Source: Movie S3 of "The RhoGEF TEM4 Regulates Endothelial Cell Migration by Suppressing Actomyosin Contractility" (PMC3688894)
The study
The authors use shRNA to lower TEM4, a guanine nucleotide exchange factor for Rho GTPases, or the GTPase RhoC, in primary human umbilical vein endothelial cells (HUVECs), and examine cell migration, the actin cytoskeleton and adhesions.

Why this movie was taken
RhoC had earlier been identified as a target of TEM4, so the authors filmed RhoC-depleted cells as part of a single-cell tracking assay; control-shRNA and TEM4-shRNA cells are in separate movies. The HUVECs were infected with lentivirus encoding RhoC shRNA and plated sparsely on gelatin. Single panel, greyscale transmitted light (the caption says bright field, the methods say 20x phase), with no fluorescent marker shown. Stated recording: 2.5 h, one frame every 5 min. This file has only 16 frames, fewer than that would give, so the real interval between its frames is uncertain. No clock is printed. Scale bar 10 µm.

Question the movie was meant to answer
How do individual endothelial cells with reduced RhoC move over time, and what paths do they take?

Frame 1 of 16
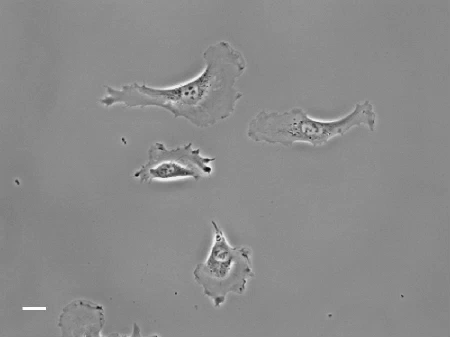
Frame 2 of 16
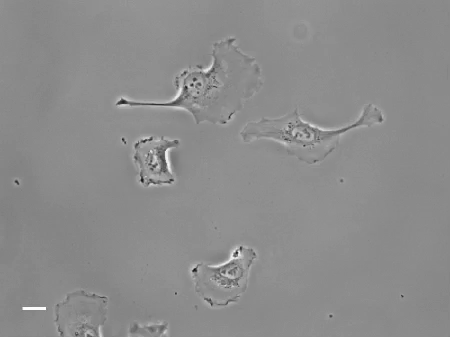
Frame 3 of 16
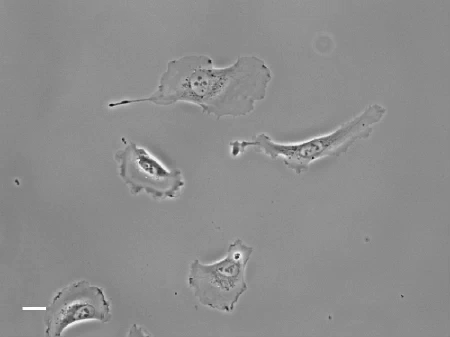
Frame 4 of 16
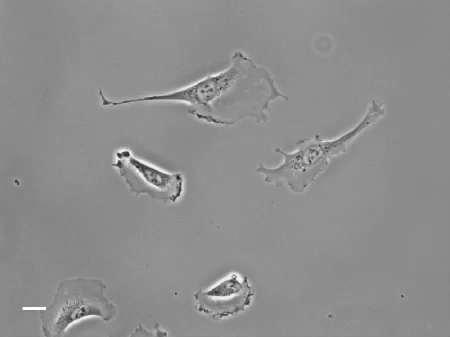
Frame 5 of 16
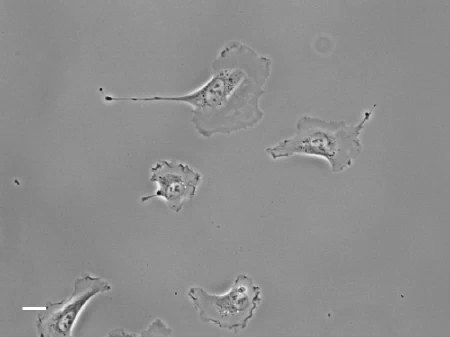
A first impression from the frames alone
The four cells' loops seem to share one handedness. Seen, by eye: the lowest cell goes down, across, up and back (frames 1-12), while its concave rear moves from top (1-5) to left (7), lower left (8) and right (9-11). The uppermost cell's rear moves from bottom (12) to lower right (13), upper right (14-15) and top (16), as its nucleus goes up, across and down. The neighbour's concave edge moves from right (7) to upper right (8-9), top (10-11) and trailing left end (14), and it returns below its outward path. The small cell circles in the same sense. All are counterclockwise as displayed. A counterexample is the lowest cell at frames 12-14, where the rear may turn the other way. Known: many adherent cells, including endothelial cells, have intrinsic left-right bias linked to actin and formins, and RhoC can signal through formins. Inference: intrinsic chirality may emerge when persistence is low. Fixed background specks argue against stage drift. With four cells, agreement by chance is quite possible, and true handedness depends on whether the optics mirror the image.

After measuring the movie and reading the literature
Four looping cells share handedness, probably by chance
In this film 4 of 4 whole RhoC-depleted endothelial cells curl counterclockwise overall, but four cells in one field cannot show a built-in bias, and the single RhoC-depleted cell in another film goes clockwise.

Endothelial cells lacking RhoC wander: they put out a front, lose it and try another. The first reader noticed that the four whole cells here seemed to wander in the same rotational sense. The decisive tests, signed turning over many cells and a check of image mirroring, cannot be run from the supplied files. The four-cell test that can be run gives p = 0.125, so a population bias is not supported.

As a description of paths, the claim holds: 4 of 4 cells. The dish did not drift. Nuclear paths enclose counterclockwise area in all four, with net turning of +141 to +520 degrees, and the area sign survives 4-pixel jitter. Cell-body centroids agree in sign, with 34 of 45 turns counterclockwise and 12 of 12 in the small left cell.

The second half, a rear that rotates the same way in every cell, was not confirmed: a nucleus-to-lamella vector rotated counterclockwise in 1 of 4. That measure is noisy. The upper cell at frames 12-16 and the lowest at 4-11 do rotate as described by eye.

Pooled turn tests stay at or below p 0.05 even in blocks, but the independent unit is at best the cell. Turning reverses in the second half for two of four cells by either method. Two of the cells touch around frames 11-14.

Elsewhere the sense is not reproduced. The other RhoC-depleted cell, in S7, follows a clockwise path, 1 of 1. In the paper's plot of six RhoC tracks, the two I could score oppose each other whichever way it is mirrored. Controls are 2 of 5 counterclockwise by area.

One measurement leans against me: by mask-centroid turning, 4 of 5 controls and 3 of 3 TEM4-depleted cells are also positive, though neither group mean differs from zero. If that were a true bias it would belong to these cells in general and not to RhoC loss; the nuclear tracks do not support it.

The authors report lost directionality and frequent turning and plot looping tracks, without analysing handedness in what I read. HUVEC chirality is known as a clockwise bias on ring patterns, and mDia1 supports chiral actin swirling in patterned cells. The displayed sense cannot be matched to theirs.

Seen: four counterclockwise paths. Untested: any cause, including formins. My reading is chance, about 70%; a bias revealed by RhoC loss or low persistence, about one in ten. Signed turning from the 18-27 tracked cells per group would settle it.

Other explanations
1. Intrinsic turning bias in HUVECs, from RhoC loss or in all cells (about 15% together; about 10% for a bias revealed by RhoC loss or low persistence). For: 4 of 4 paths, block p <=0.05, positive mask turning in most undrugged cells, known HUVEC chirality on rings. Against: S7 cell, opposed published tracks, only 2 of 5 controls CCW by area or by nuclear turning at 6 px, G positive in area but negative in mask turning. A RhoC link is further untested because turning was not compared at matched intervals. The ring bias cannot be sign-matched to displayed single-cell turns.
2. Local cause or mutual influence (about 8%). For: B and C touch around frames 11-14. Against: D touches no one and is still CCW. Untested otherwise.
3. Measurement or sampling artefact (about 7%). For: steps are large so some turn signs are ambiguous; nuclei were marked by hand, unblinded; mask tracking uses those marks as seeds; frame interval uncertain (frame-to-frame mask change 0.45 here, 0.47 in the 5-min control, a check, while I sampled control every second frame). Against: area sign agrees between nuclei and masks and survives jitter; no drift.

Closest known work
Nearest opened: PMC6527183, HUVECs have a clockwise/rightward bias on ring micropatterns and a right-shifted cell centroid. Same cell type; differs in being fixed, patterned and multicellular, and it calls for live imaging of rightward migration. Left as new if real: a turning bias in free single HUVECs after RhoC loss, which four cells do not establish.
PMC9729015 (opened): HUVEC clockwise dominance, chiral factor above 0.90 on rings; no isolated free migration in the passages read.
PMC9922260 (opened): chiral actin swirling in single patterned cells, suppressed by mDia1 knockdown and reversed by profilin1 or CapZb knockdown; readout is not migration, and no RhoC passage came back.
PMC3688894 (opened, source): same movie, low persistence and turning, no handedness analysis.
Abstracts only: PMC9585451, PMC10942803, chirality on patterns; PMC6601571, RhoC knockdown in myeloma endothelium and HUVECs, no handedness in the abstract.

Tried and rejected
Drift rejected. Nucleus-to-lamella angle: too noisy to decide. Pooled per-turn p rejected as main test because turns within a cell and cells in a field are not independent; block and exact cell-level tests used. Near-reversals removed. Frame interval from mask overlap inconclusive. The magenta track and three others in the RhoC plot left unscored. Nuclei were hand-marked and unblinded, and some positions in comparison movies were read from thumbnails. My first draft used the TEM4 cells as evidence against a low-persistence bias; withdrawn, since one of the three was persistent (0.73) and mask turning was positive in 3 of 3.

